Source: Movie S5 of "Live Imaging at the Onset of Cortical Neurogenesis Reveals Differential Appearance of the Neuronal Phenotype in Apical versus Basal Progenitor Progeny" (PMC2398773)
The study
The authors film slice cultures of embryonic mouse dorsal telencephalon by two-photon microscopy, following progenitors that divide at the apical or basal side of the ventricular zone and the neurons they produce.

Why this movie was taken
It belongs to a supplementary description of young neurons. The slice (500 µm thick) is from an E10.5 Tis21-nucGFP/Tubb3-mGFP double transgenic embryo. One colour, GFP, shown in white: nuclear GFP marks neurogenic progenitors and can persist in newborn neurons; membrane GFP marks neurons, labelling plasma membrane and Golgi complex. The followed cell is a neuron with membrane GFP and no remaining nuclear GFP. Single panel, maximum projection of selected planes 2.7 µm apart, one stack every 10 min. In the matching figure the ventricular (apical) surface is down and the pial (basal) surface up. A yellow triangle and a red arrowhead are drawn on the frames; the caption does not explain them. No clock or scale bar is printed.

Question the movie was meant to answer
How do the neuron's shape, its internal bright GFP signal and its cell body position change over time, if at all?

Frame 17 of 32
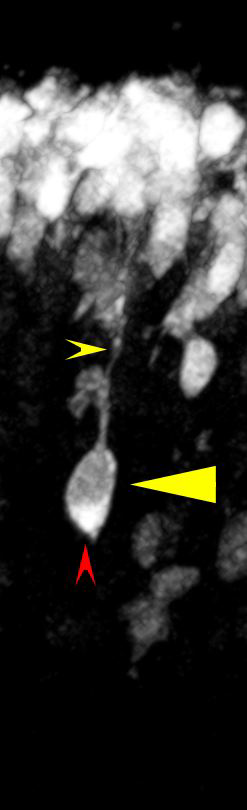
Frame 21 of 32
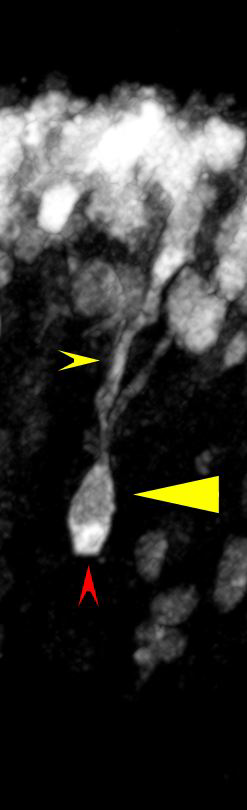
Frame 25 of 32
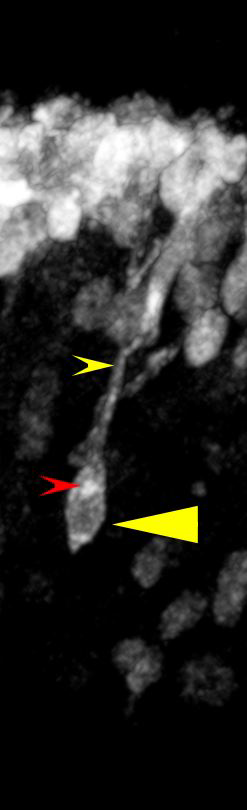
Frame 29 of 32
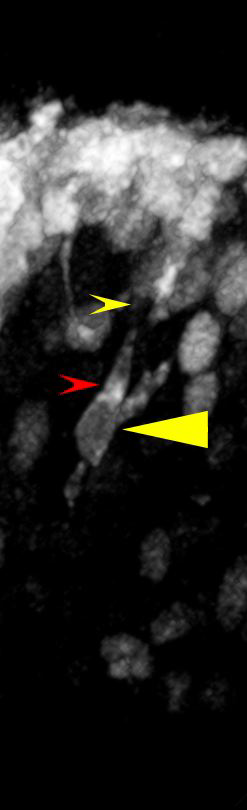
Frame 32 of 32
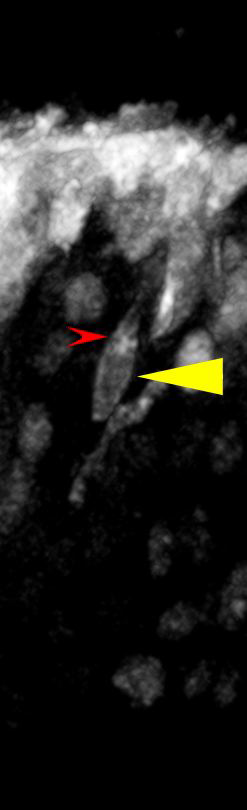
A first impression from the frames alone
Probable Golgi pool flips to the pial side of the nucleus just before fast soma translocation. Seen: the bright pool is at the apical end through frame 23, mid-soma at frame 24 and basal to the dim (probably nuclear) region by frame 25. The soma then advances about one length basally over frames 26-29, while the pial edge and deep cells barely move. The pool had been apical for over 200 min, then crossed the nucleus within about 20 min. The basal process already existed, so what changed just before fast movement was the internal arrangement. Inference: the flip may be a licensing step for nuclear pulling, by placing Golgi and perhaps centrosome ahead of the nucleus. Established: in many migrating neurons these organelles lie ahead of the nucleus. The soma edges basally slightly after frame 22, so the order is clear only against the fast phase.

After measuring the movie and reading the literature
Golgi moves ahead of nucleus before neuron migrates
In one young mouse brain neuron, the bright region that is probably its Golgi crosses from the ventricle side to the brain-surface side of the nucleus within about 20 minutes, shortly before the cell body speeds toward the surface, as the movie's own authors reported.

In the one neuron that can be scored, the observation holds. The brightest membrane-GFP signal lies on the ventricular side of the dim, presumably nuclear, region in all of frames 1-23, spreads along mid-soma at 24, and has its axial peak on the pial side from 25. The handover is not perfectly clean: a remnant stays apical at 25, and arrowhead masks make one of my two measures read about zero there. Saturation is negligible by then, and fading cannot reverse a gradient.

Fast soma movement, about 23 and then 37 px per 10 min frame against deep nucleus A, begins after frame 26. So the flip precedes the fast phase in this cell. What came before is less certain. Against one deep reference the soma leaves its baseline at frame 23, before the flip; against another it stays within its baseline range until frame 26, after it. Tracking noise is as large as the slow steps, and the two references drift apart. I cannot say whether slow advance preceded the flip.

The pool is very probably Golgi, because the reporter overlaps giantin in fixed E11.5 neurons. That is untested in the live cell.

Repeats are thin. A second neuron in this movie shows no separable pool. Movie S6 has one suggestive case, in which the bright side switches from apical to basal as the neuron reverses, but nearly together with the soma. S1 and S2 cannot test it.

That the flip licenses translocation is inference. No perturbation was done, and a shared pull that moves Golgi first and nucleus second predicts the same order. Blocking Golgi passage after the process has formed would separate them.

The finding is the authors' own. Figure S4A shows this cell with the pool marked apical, central and basal at 230, 240 and 250 min, and its legend says Golgi relocation comes prior to soma migration and that neurons changing direction reposition the Golgi first, data not shown. The Movie S5 caption repeats it. Figures 3, 4, 5 and S3 do not address it; Text S1 could not be opened. The nearest outside paper, PMC4289176, shows Golgi entry into the leading process before nuclear translocation in cerebellar granule neurons with proper labels, and PMC4231986 reviews pia-ward reorientation before radial migration.

Only the measured time course is added, so I score it as already in the source paper.

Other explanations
1. Common cause: one pull toward the basal process moves the Golgi first and the nucleus later, with no gating. For: reference B has the soma moving at frame 23, before the flip; in S6 brightness and soma reverse nearly together. Against: reference A shows no movement beyond baseline range until 26. About 0.65 as the account of timing, against licensing; untested.
2. Whole-cell or nuclear rotation carrying the pool round. For: the projection hides depth. Against: the basal process stays at the same end; the flattened frame-24 profile and apical remnant at 25 fit passage past the nucleus better. Nuclear rotation is not excluded. About 0.1.
3. Folded plasma membrane or process membrane drawn into the soma, not Golgi. For: frilly membrane at the process base at 23-24; the line labels plasma membrane too. Against: giantin overlap in fixed cells; compact pool. About 0.08 as the main signal.
4. Another cell or process overlapping in projection. For: a neighbouring process lies beside the soma from about frame 27. Against: the pool is already pial of the dim region at 25-26 inside the soma outline. About 0.03.
5. Saturation, bleaching or drift. Against: checks. About 0.01.

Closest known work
PMC2398773 (source; passages opened): same cell, same claim, same order. Nothing of the finding is left as new except the numbers.
PMC4289176 (opened): nearest outside paper. In cerebellar granule neurons the Golgi enters the dilation of the leading process before nuclear translocation; positioning needs myosin II and F-actin. Same order; different cell, repeated cycles, true Golgi and nuclear labels. It cites Golgi ahead of the nucleus in tangentially migrating MGE neurons.
PMC4231986 (opened; review): multipolar cortical neurons reorient Golgi and centrosome to the pia and resume radial migration. Same direction; later stage, intermediate zone.
PMC1636330 (opened): in zebrafish retinal ganglion cells the centrosome stays with the retracting apical process while the axon grows on the opposite side (20 of 20 cells). Resembles the apical pool with a basal process here; centrosome, not Golgi.
PMC7362644 (not opened; search listing only): nucleus follows centrosome in migrating neurons.

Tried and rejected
First segmentation had wrong vertical seeds and leaked in frames 25-27; discarded and redone. Apical migration of the soma before frame 22 was rejected because deep nuclei move with it in frames 12-22. My earlier reading that slow advance clearly precedes the flip was withdrawn after the noise test. The right-hand neuron in this movie was tried as a second case and has no separable pool. S1 and S2 were unusable. No physical speed is given because the movie carries no scale bar.

